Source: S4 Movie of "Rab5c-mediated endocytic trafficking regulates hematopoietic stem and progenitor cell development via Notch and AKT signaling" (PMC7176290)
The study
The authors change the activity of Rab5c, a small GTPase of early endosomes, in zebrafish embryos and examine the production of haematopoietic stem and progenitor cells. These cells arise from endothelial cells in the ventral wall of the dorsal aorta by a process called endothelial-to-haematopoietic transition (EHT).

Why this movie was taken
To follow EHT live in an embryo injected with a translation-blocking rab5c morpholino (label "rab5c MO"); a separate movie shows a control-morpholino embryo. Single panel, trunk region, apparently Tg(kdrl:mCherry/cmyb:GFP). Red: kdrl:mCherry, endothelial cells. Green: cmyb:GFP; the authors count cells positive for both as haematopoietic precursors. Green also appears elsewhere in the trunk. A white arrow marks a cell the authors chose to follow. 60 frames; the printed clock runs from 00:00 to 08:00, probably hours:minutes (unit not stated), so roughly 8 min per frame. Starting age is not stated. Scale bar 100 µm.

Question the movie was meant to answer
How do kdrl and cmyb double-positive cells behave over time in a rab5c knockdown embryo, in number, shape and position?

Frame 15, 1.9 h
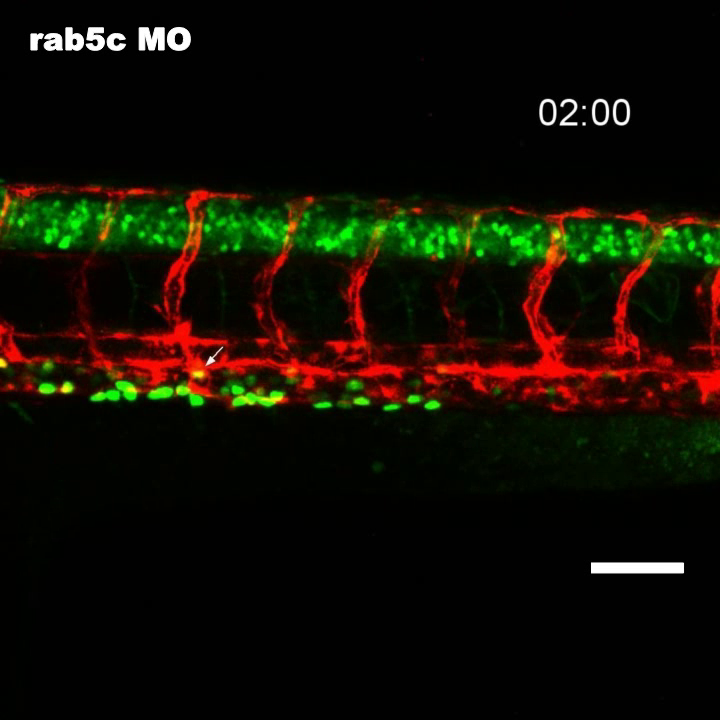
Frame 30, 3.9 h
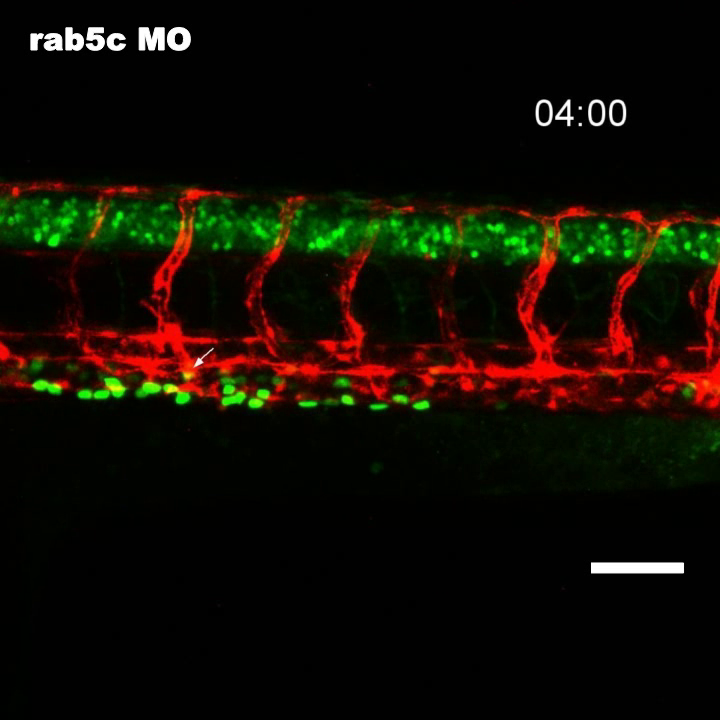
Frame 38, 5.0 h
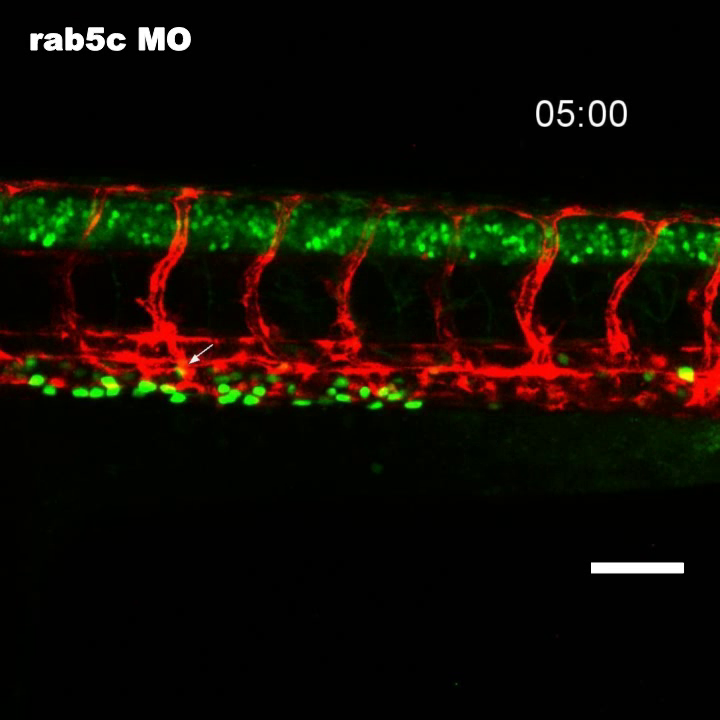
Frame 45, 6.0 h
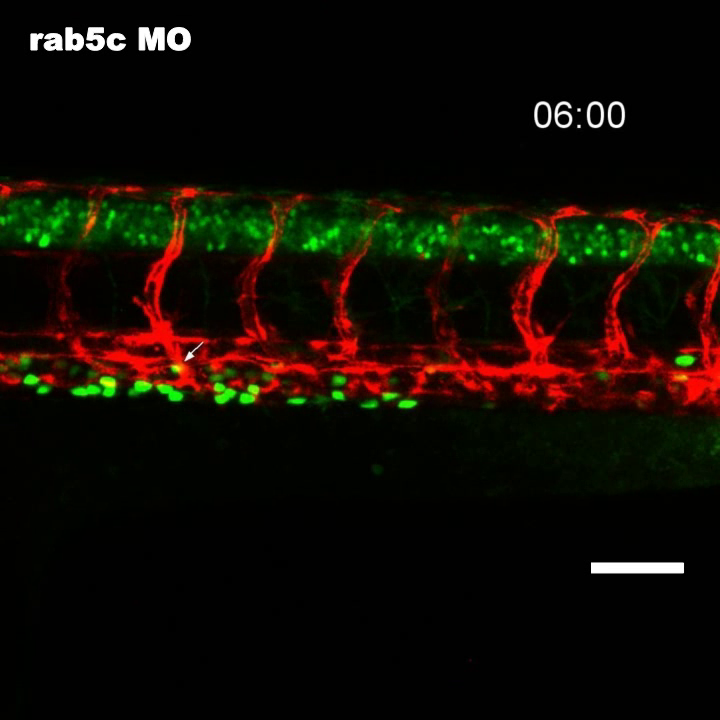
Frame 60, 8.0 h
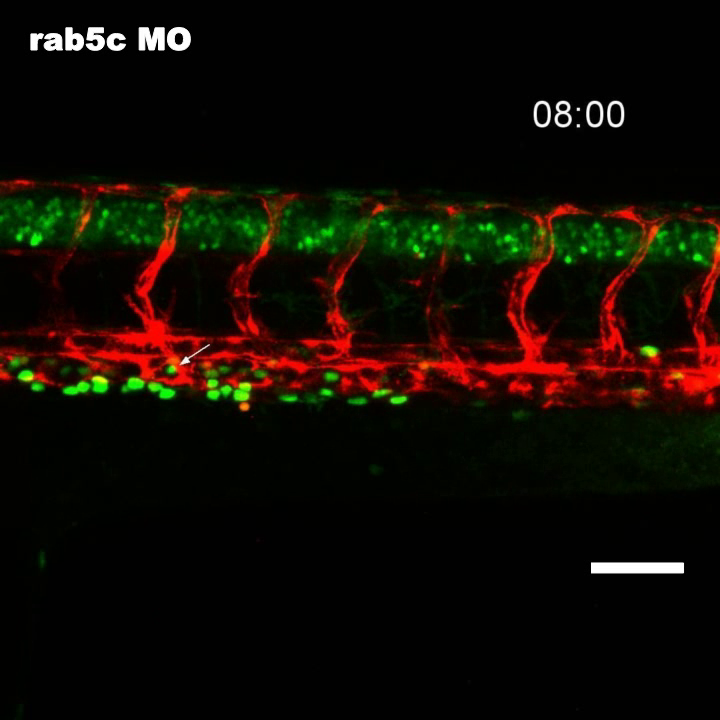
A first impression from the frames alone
The marked precursor waits about six hours, then rounds up and loses kdrl overlap but stays against the floor. Frames: the cell is stretched along the wall with both reporters at first, then shortens. Between about 6.1 and 6.9 h it becomes a round, kdrl-poor, GFP-positive body just under the wall, and it has not moved away by 8 h. Notes: several control cells also wait about seven hours, so the wait is not itself a defect. Established: EHT cells normally bend out of the wall and detach. Inference: rounding may be separable from release, for example if Rab5c-dependent junction turnover is needed for the last attachment. Early death without fragments and plain slow emergence fit equally well.

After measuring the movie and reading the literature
Rounded blood precursor lingers at aorta, cause untested
In one rab5c-knockdown fish embryo a single tracked blood precursor becomes a round green body just under the aortic wall and is still there about 75 minutes later when the film ends, which is within published normal exit times but cannot, from one cell, be called either normal or a defect.

What cannot be settled comes first: this is one cell in one morphant embryo, in a flat projection that ends at 8 h. Depth, junctions, cell death and eventual release were not recorded, so why the cell stays is untested.

What is seen is real. Blood stem cell precursors bend out of the aortic floor, round up and leave. The arrowed GFP body can be followed through all 60 frames. It begins elongated (aspect ratio 1.8-2.1) and overlapped by kdrl red; from about 6.6 h it is round (1.1) and red-poor, and until 8 h it shifts only about a pixel after drift correction.

The details differ from the first reading. The cell was already compact at about 3.3-4.5 h and lengthened again before final rounding. Red disappears first from its lower-left face, from about 4.3 h, with the wall side red until about 6.6 h, and GFP content is retained although the neural tube dims by 45%. I infer a green body moving out from the red wall rather than reporter shutdown. At the end its centre is about 12 px (13 µm) below the bright line, so it may already be outside the wall. A dim green lobe above it could be a tether or a second cell.

The control is less decisive than I first judged. Of two control cells measured, one stays rounded on the floor for about 2.2 h, but it is still fully red. The other is kdrl-poor, like the morphant cell, but lies 23-30 px below the line in the last six frames, against 9-12 px for the morphant body. So no measured control cell shows the same kdrl-poor stay near the wall, which counts modestly against calling it normal. Published normal embryos keep the ordinary reading ahead: exit takes 5.48 h on average from cup stage, varies widely, and ends with a membrane foot; an extruded cell may remain in contact with the floor.

The source paper shows this cell in S2H Fig up to 07:00 and says such cells become spherical and emerge, concluding that Rab5c is dispensable for EHT. Rounding is shown; departure is not shown in the figure or by 8 h in the movie. That is a caution about one example, not evidence of a defect.

Likelihoods: normal-range EHT cut off by the end of filming about 60%; two cells superposed about 22%; Rab5c-specific release failure about 7%; early death about 6%; imaging effects about 5%.

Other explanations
1. Two cells in projection: a kdrl-poor cmyb+ cell over a dim kdrl+ wall cell, or a daughter (about 22%). For: a separate orange lobe with green above background stays at the wall, and red and green separate spatially. Against: the bright blob tracks continuously and no division is seen. Untested without z.
2. Rab5c-dependent failure of last release, rounding uncoupled from detachment (about 7%). For: static about 1.3 h; possible tether; kdrl-poor control cell A went 2-3 times as far from the wall. Against: one cell, the film ends, normal exits are long and variable, the body may be out already, no junction marker.
3. Early death (about 6%). For: more TUNEL+ gfi1+ cells in morphants at 28 hpf (Fig 5C-D); the body's half-maximum area shrinks about 25% late. Against: GFP retained, no fragments. No live death marker.
4. Drift, focus, saturation or bleaching alone (about 5%). Drift was measured and removed and wall red stays high; focus is untestable in a projection.

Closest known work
PMC6105311 (opened), nearest: normal zebrafish EHT; exit times highly variable, mean 5.48 h from cup stage, with plateaus and a membrane foot attached to the floor before release. Same: long wait and last attachment. Differs: unperturbed embryos, from 48 hpf, resolved in 3D.
PMC11136496 (opened): two emergence types, one rounded/ovoid; junctional recycling; an extruded cell can remain in contact with the floor. Differs: no Rab5c perturbation in the passages read.
PMC7176290 (source, opened): same cell, same rounding, read as emergence; timing and distance from the wall not measured.
PMC8292304 (abstract only): Rab5C/RIN2 in endothelial VEGFR2 trafficking; no EHT release in the abstract.
Left as new: only that this one morphant cell is still beside the wall at 8 h.

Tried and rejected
Single late rounding at 6.1-6.9 h: rejected. Abrupt reporter shutdown: disfavoured, overlap is lost from one side over more than two hours. Repeated frames: none. GFP loss or fragments as a sign of death: not seen. My first use of control cells A and B as a match for the morphant's stay: withdrawn after the wall-distance test, because B is still fully red and A has already separated. Tracking control cell B beyond frame 44: the tracker changed cells, so only frames 24-40 are used. Other control cells were viewed but not measured; the left and middle groups are too crowded to keep identity. Morphant right-edge cells as release controls: identity unsafe. Searches on Rab5 or endocytosis with EHT release found no direct test.

